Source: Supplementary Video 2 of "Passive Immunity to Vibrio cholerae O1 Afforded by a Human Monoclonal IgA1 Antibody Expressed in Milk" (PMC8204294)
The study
The authors made transgenic mice that secrete ZAC-3, a human dimeric IgA1 monoclonal antibody against the core/lipid A region of Vibrio cholerae O1 lipopolysaccharide, into their milk. They test the milk in newborn mice challenged with V. cholerae and on bacteria in culture.

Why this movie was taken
It is the antibody-treated half of a liquid motility assay; a separate movie shows bacteria in milk without the antibody. Mid-log phase wild-type V. cholerae O395 (classical Ogawa) in LB were mixed with a 1:100 dilution of milk from mouse 172, which contains ZAC-3 IgA1. The images are greyscale, with no fluorescent marker. Two 10 s clips of 100 frames each (about 0.1 s per frame) are joined one after the other, labelled 0min and 5min after treatment. The jump between the labels is a gap in time. No scale is given, and the paper does not name the round objects.

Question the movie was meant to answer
How do the bacteria move in this milk just after mixing and 5 minutes later?

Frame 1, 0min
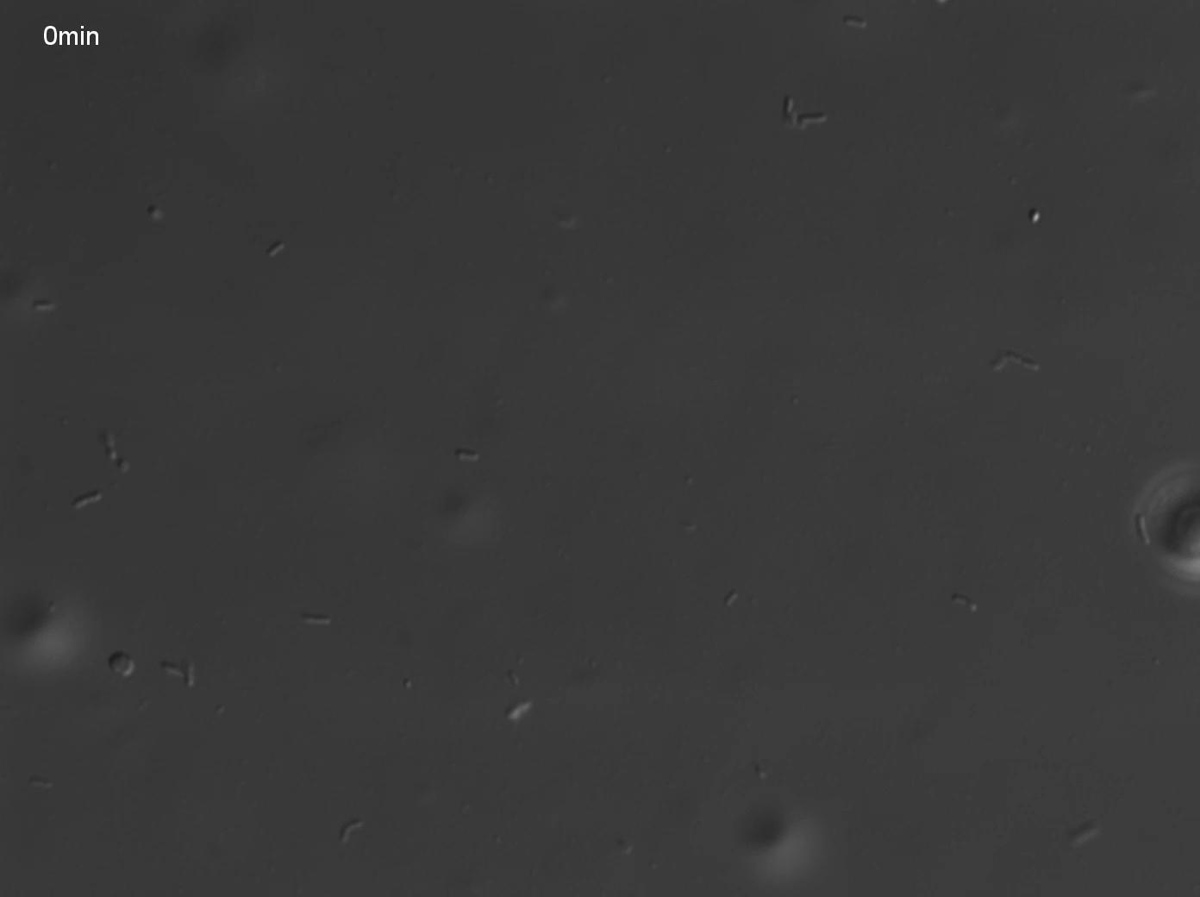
These are Vibrio cholerae O395, curved rods that each swim with a single polar flagellum turned by a sodium-driven rotary motor. The flagellum is wrapped in a sheath continuous with the outer membrane, and other work finds LPS on the sheath as well as the cell body. ZAC-3 binds the core/lipid A region of that LPS. As dimeric IgA1 it has four antigen-binding arms, so it could join neighbouring cells into clumps, tether flagella, or coat and stress the envelope enough to slow swimming. The movie tests whether swimming is lost, and whether loss comes with clumping or without it.

Just after mixing, the population is sparse and mostly dispersed: short rods lie singly, many well apart, and no large aggregate has formed. A few cells touch in bent or V-shaped pairs. In a mid-log culture these may be daughters that have not separated, so they are not yet evidence of cross-linking. Faint, blurred rods are probably cells at other depths, as expected in liquid. The round bodies are probably milk fat globules, and one rod lies against the largest. The flagella are too thin to see here, and a single frame cannot show which cells are swimming.

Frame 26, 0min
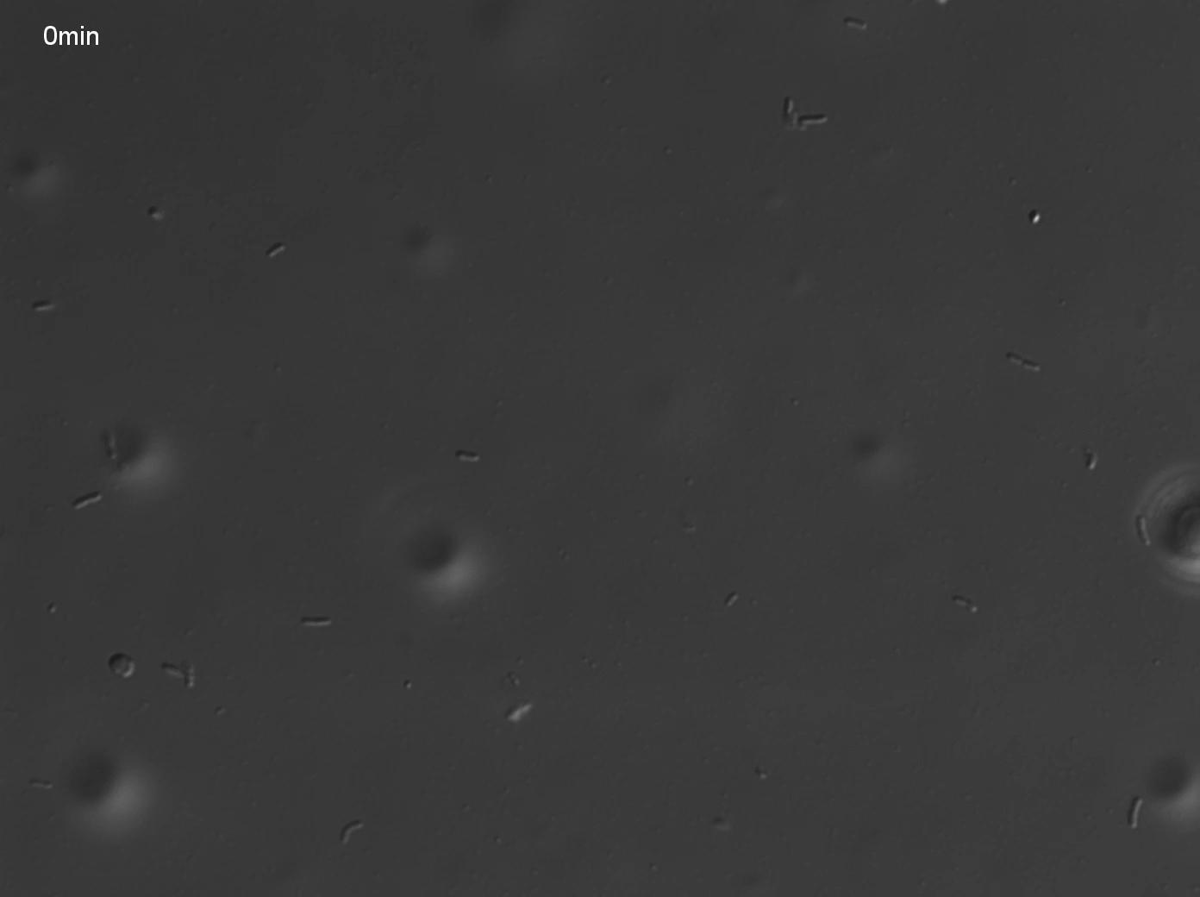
Almost none of the in-focus vibrios are swimming in this clip, even though it is labelled 0min. Over roughly 2.5 s most rods and touching pairs hold their places, whereas in other work free-swimming V. cholerae travel many body lengths per second. The blurred round bodies, probably fat globules, cross the field together at a steady pace, and faint rods drift the same way, so the liquid is flowing. Sharp rods that stay put while globules pass over them are probably held on the glass.

The cells that do move look carried, not propelled. One rod creeps about two cell lengths downstream, tips end-on, lies along the flow, then swings across it, comes into sharp focus and stops. Another drifts in as a blur and is likewise caught near the large globule. Both fit shear tumbling followed by capture on the glass.

Contacts can also be lost. What looked like the bent arm of a V-shaped group is a separate cell: it hangs at the pole of a straight two-segment rod for about 0.3 s, swings over it and drifts off at a third to a half of the globules' speed. That contact was weak, or only a chance crossing, so it is no evidence for a firm antibody bridge.

No clumps form, so large-scale agglutination does not explain the stillness. ZAC-3 may already have slowed the motors or flagella during mixing and mounting, but adhesion to glass remains possible.

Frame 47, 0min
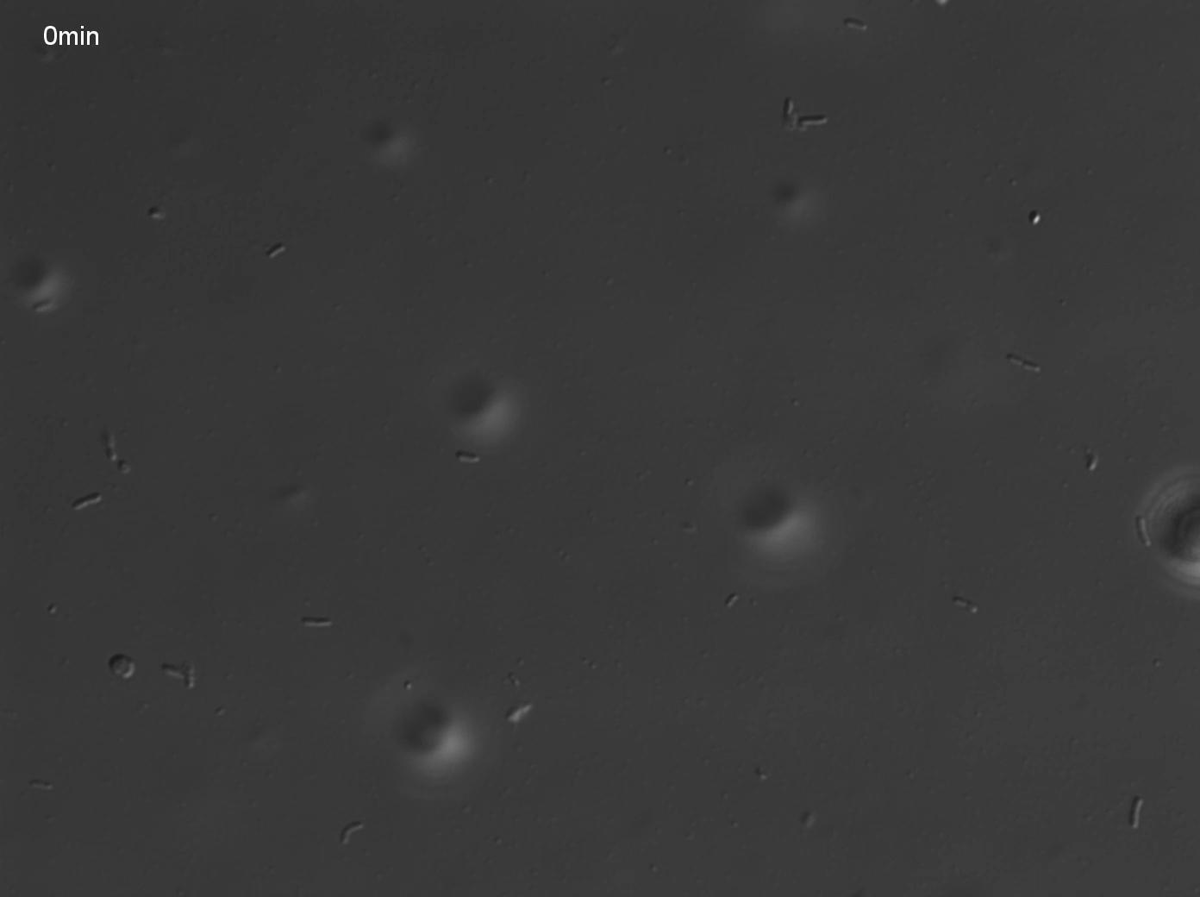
The vibrios still show no swimming, and loose rods help separate lost propulsion from simple sticking. One faint rod, which appears to lie above the glass, enters the view at the start of the roughly 2 s interval and travels at nearly the same speed and in the same direction as the probable fat globules. A second enters near the upper left soon after, at about 0.6 of that speed. It turns from oblique to along the flow, shows a curved comma-shaped outline within about a second of entering, then stands more upright as it blurs. Shear should tumble a loose rod in this way, and neither cell dashes or heads across the stream, as expected if the flagella give little thrust. Adhesion to glass cannot explain stillness in cells that are free to drift. A smaller faint body near the lower edge moves at about a quarter of the globules' speed, probably because liquid flows more slowly near the glass.

The sharp rods and touching pairs stay in place while globules pass over them, and no clumps form. ZAC-3 bound to LPS on the envelope or sheath could be impairing flagellar work, but a few drifting cells might have been non-motile anyway; the untreated-milk movie is needed to judge that.

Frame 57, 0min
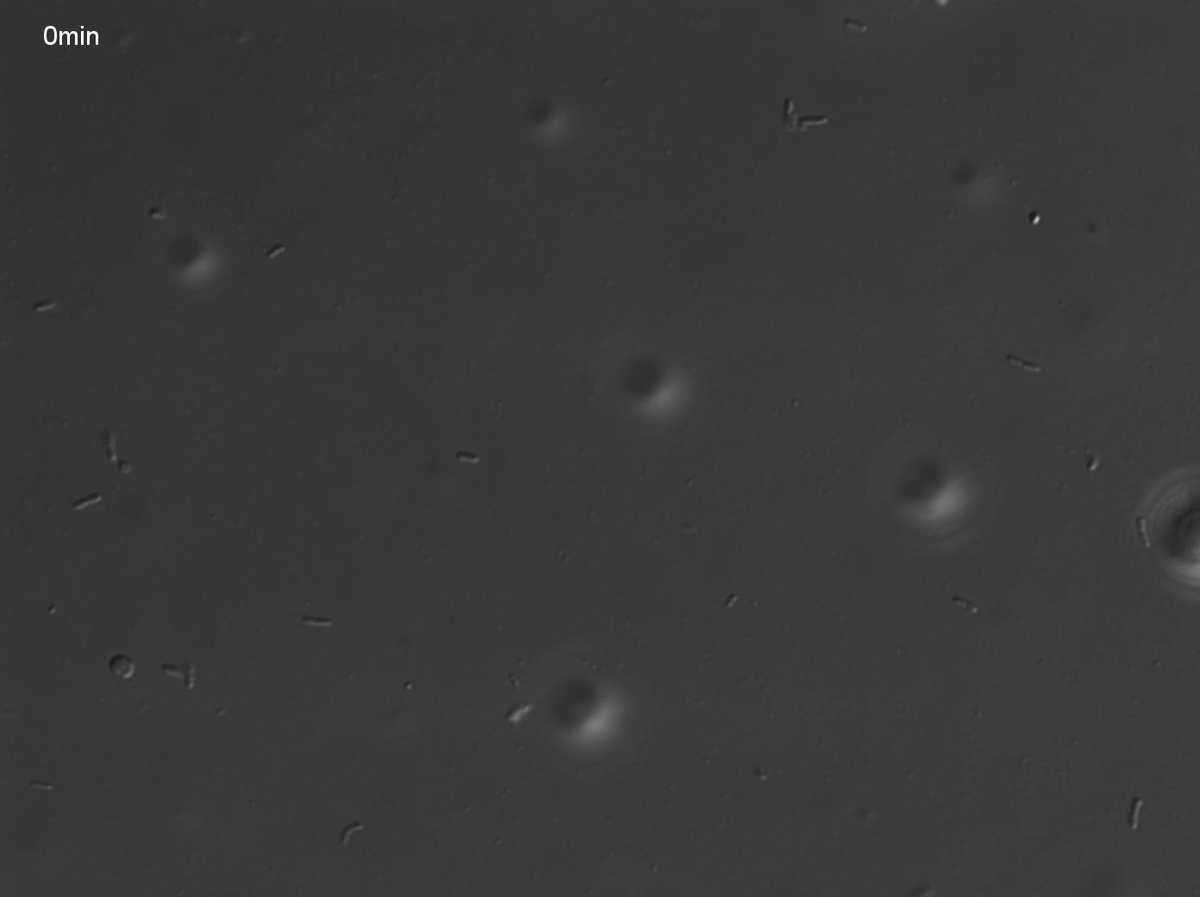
The vibrios still show no swimming over this interval of about a second, time enough for a free-swimming *V. cholerae* to cover many body lengths. The clearest test comes when a probable fat globule passes over one rod near the lower part of the field. The rod reappears behind it at the same place and angle, so it was neither dragged along nor caught on the globule. The two probably lie at different depths, with the rod held firmly on the glass.

Faint small bodies drift with the globules at speeds from roughly two-fifths of theirs to almost equal. That range fits slower flow nearer the glass, and none darts or turns against the stream.

The cells remain separate, with no new contacts, so loss of movement here does not depend on clumping. Attached rods cannot reveal whether their motors still turn, so ZAC-3 acting on the flagellum or envelope remains possible but unproven.

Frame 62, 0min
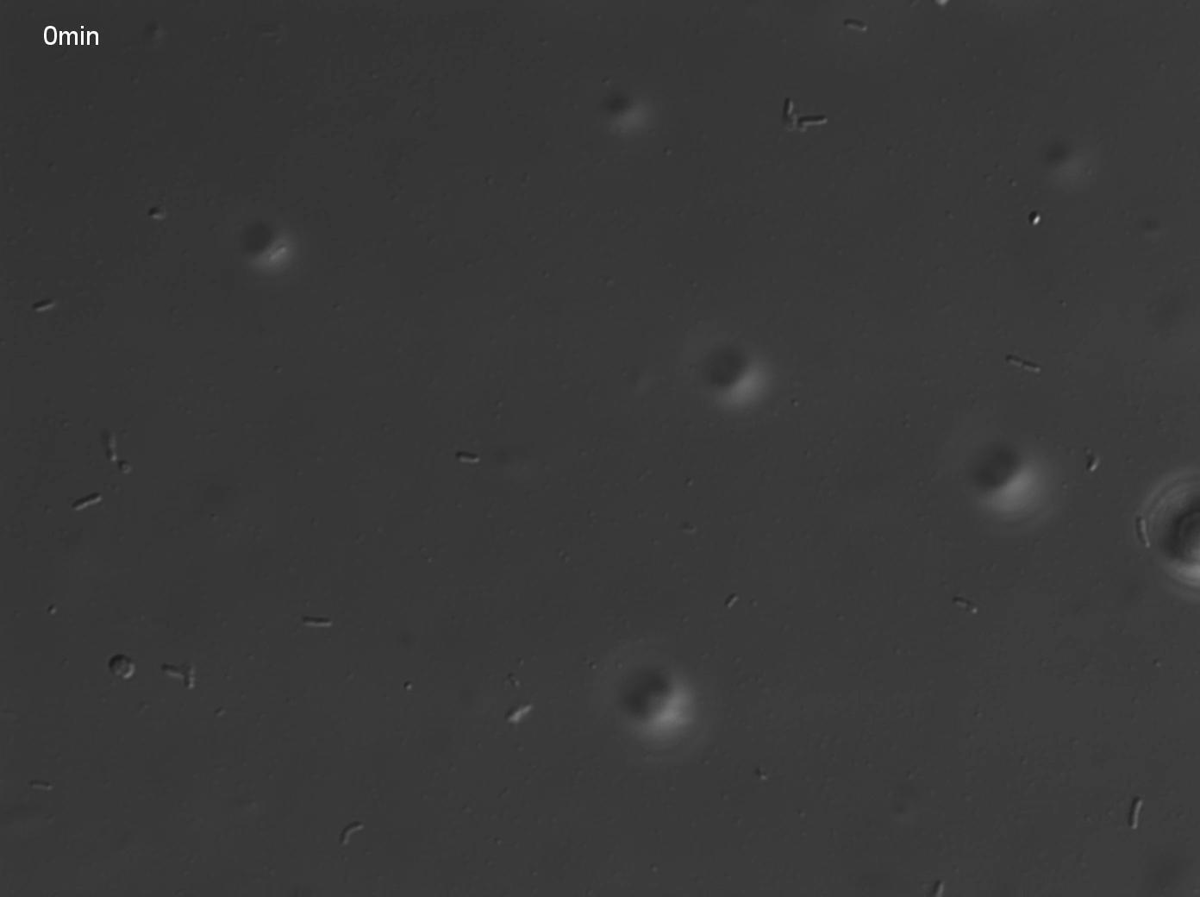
The attached vibrios still make no headway over this half second, and a second globule crossing supports the view that they are held on the glass. One probable fat globule reaches a single rod in the upper left and overlaps it, yet the rod keeps its place and angle and stays sharp through the blur. Another globule moves clear of the rod near the lower centre and leaves it where it was. The globules therefore seem to pass above the cells without dragging them, and fat is not capturing bacteria in these encounters.

One rod edges into view at the bottom, moving with the stream at roughly a fifth of the globules' speed. That pace suits passive drift close to the glass, and it shows no dash of its own, though its brief track cannot exclude weak flagellar thrust. The cells remain dispersed, so stillness still comes without clumping. Whether ZAC-3 has impaired the flagella or promoted attachment, or the cells simply stuck, remains unresolved.

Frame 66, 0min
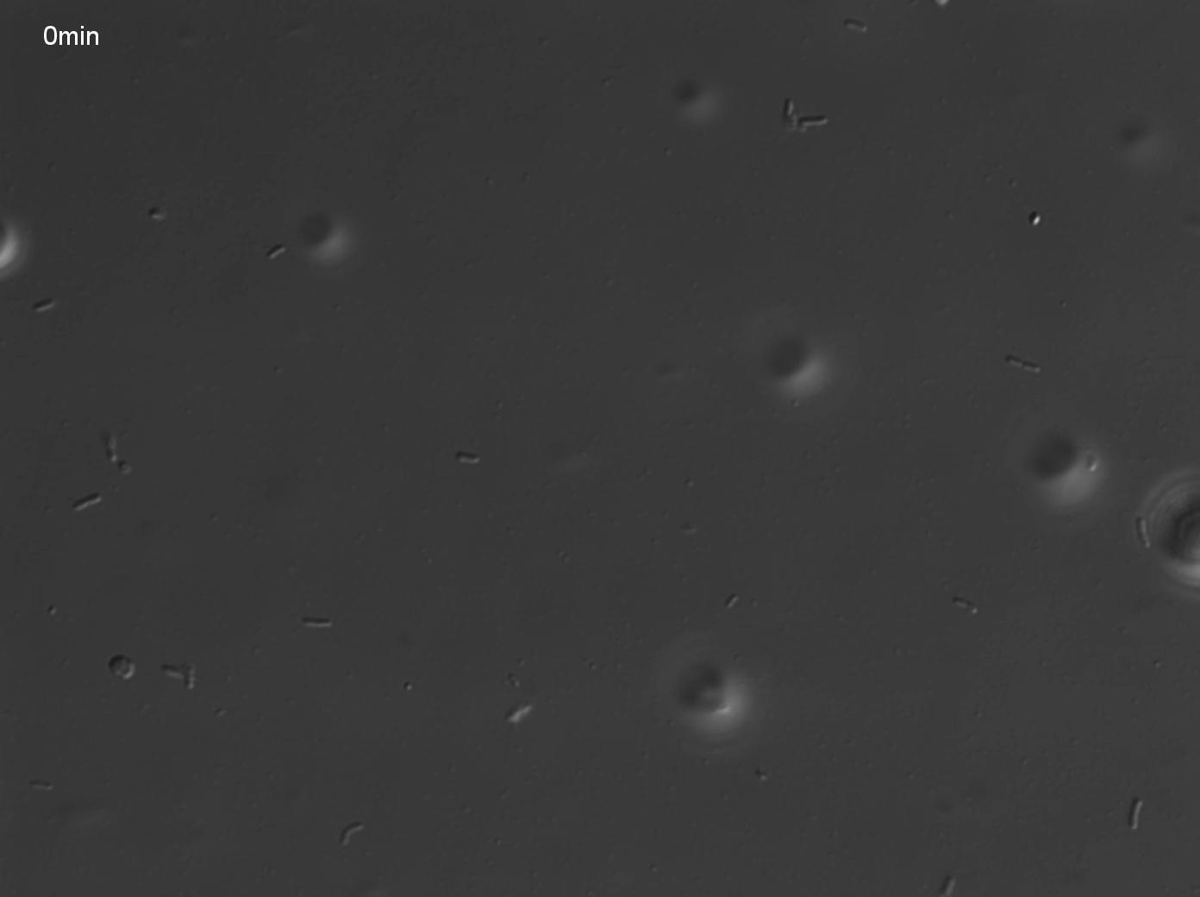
The attached vibrios hold their places for another 0.4 s, and the rod in the upper left that a probable fat globule had covered now completes the test. The globule has moved clear and the cell lies behind it at the same place and angle, so fat neither caught nor dislodged it. The cell was presumably held on the glass below the globule's path.

Higher in the liquid, a faint elongated body near the middle, possibly an out-of-focus vibrio, drifts at about globule speed with no dart of its own. The rod at the bottom edge still creeps downstream at roughly a fifth of that speed, which strengthens the case for passive drift close to the glass.

The lowest globule carries a bright streak that travels with it and changes shape. This could be surface texture on a turning globule or a bacterium stuck to it; the blur prevents a choice. No clumps form, and whether ZAC-3 caused the stillness remains unresolved.

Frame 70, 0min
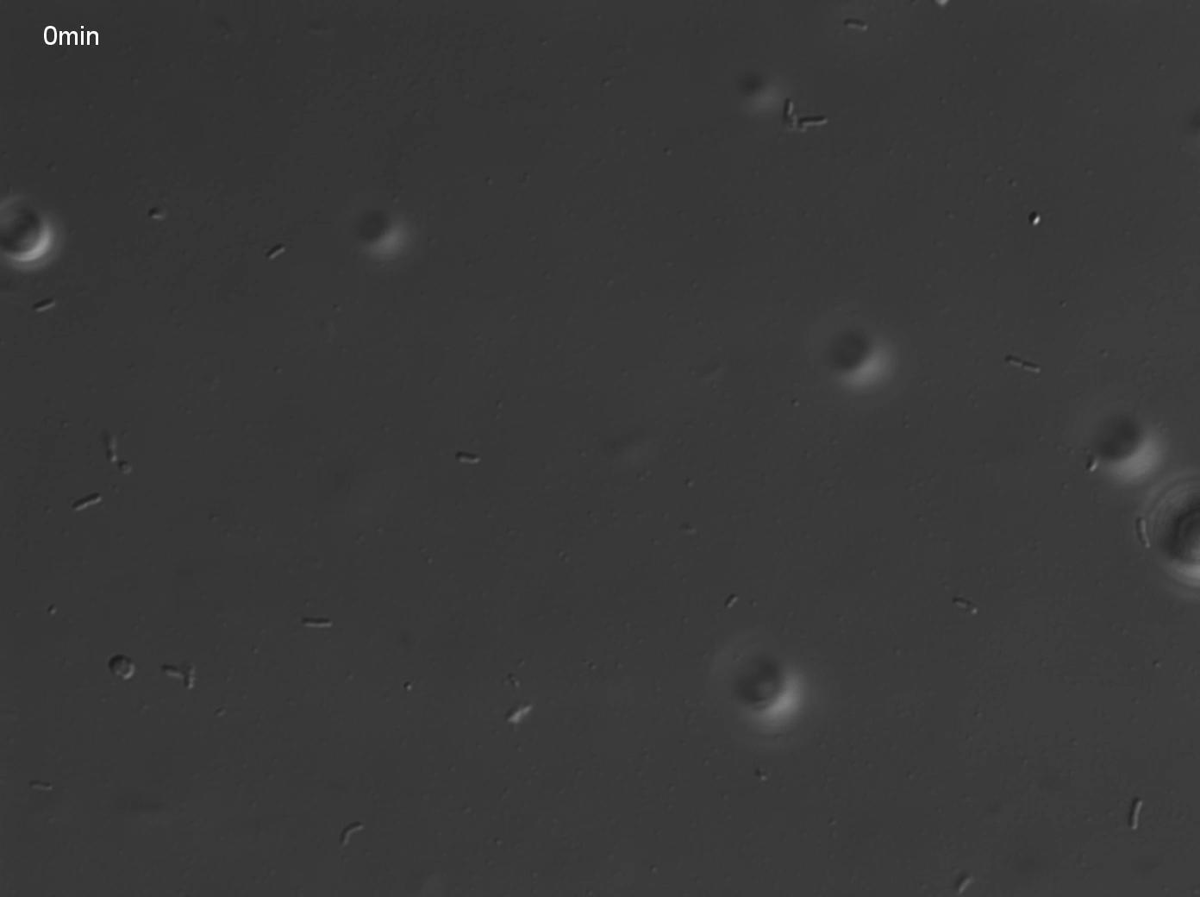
The shear in the flow is enough to account for the cells that move here, and the attached vibrios still make no headway over about 0.4 s. The rod at the bottom edge creeps downstream at roughly a quarter of the blurred globules' speed and tilts to a more oblique angle. Fluid moving faster on the side away from the glass can turn a rod this way, although weak flagellar torque cannot be excluded. A globule entering at the left, in sharper focus, also travels at only about two-thirds of the speed of the blurred ones, which supports slower flow near the focal plane.

Beside the large globule, a small bright body, possibly a short or end-on vibrio, stays put as another globule passes over it, so it too is held below. The streak on the lowest globule fades and slips back toward its centre, which fits surface texture or a separate body beneath better than a firmly stuck cell. No clumps form.

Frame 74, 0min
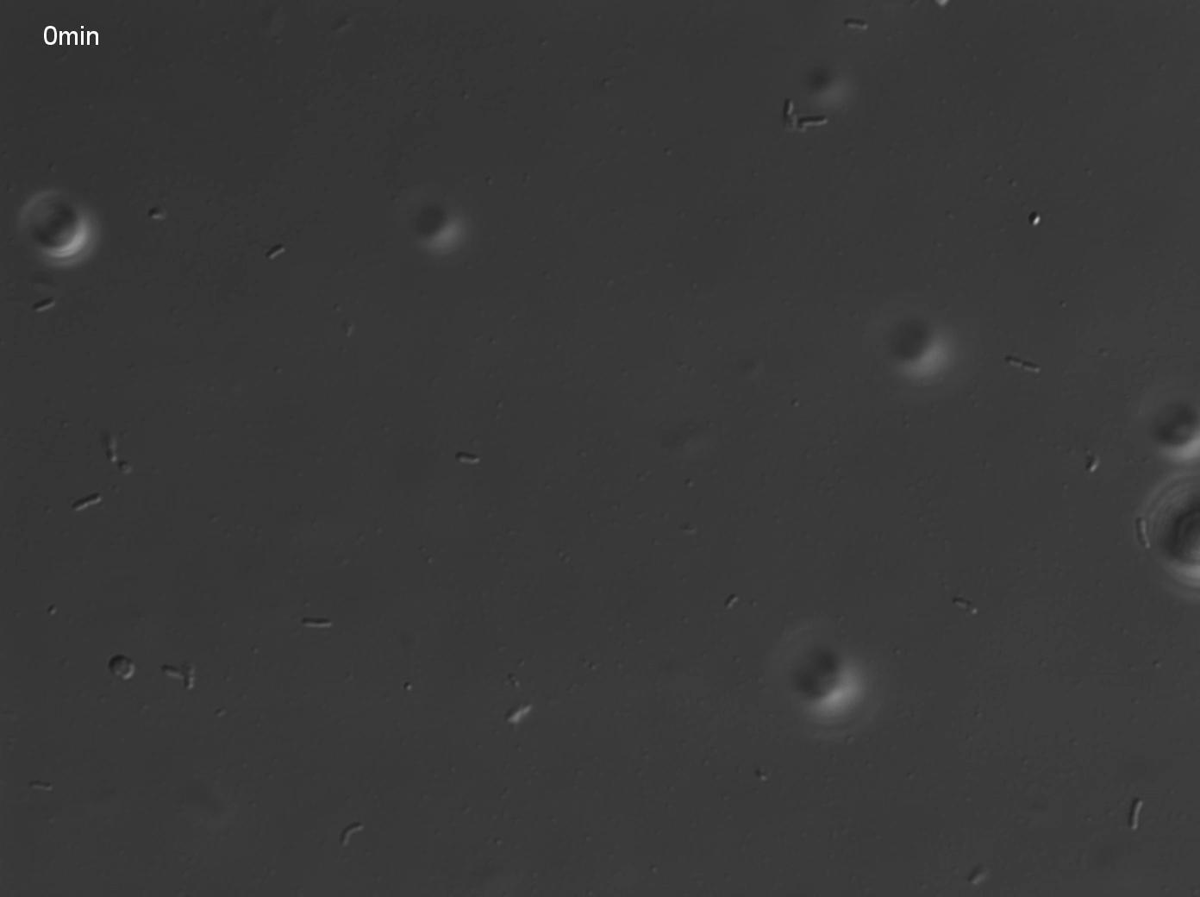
The vibrios on the glass still make no headway over another 0.4 s, and the touching pair near the top now shows that both its cells are held. A probable fat globule crosses the pair, which keeps its place and bent outline, so the passing flow neither separates the cells nor swings one about the other. That fits two cells each anchored to the glass, and does not show whether ZAC-3 or unfinished division joins them. The small body beside the large globule is also uncovered in its original place, completing that test.

The rod at the bottom edge is now fully in view and keeps creeping downstream at about a quarter of the blurred globules' speed. Its slow pace, without a dash or reversal, favours passive drift. A faint elongated body higher in the liquid, possibly a vibrio, moves at nearly globule speed. The sharper globule at the left still travels at about two-thirds of that speed, consistent with slower flow near the focal plane. No clumps form.

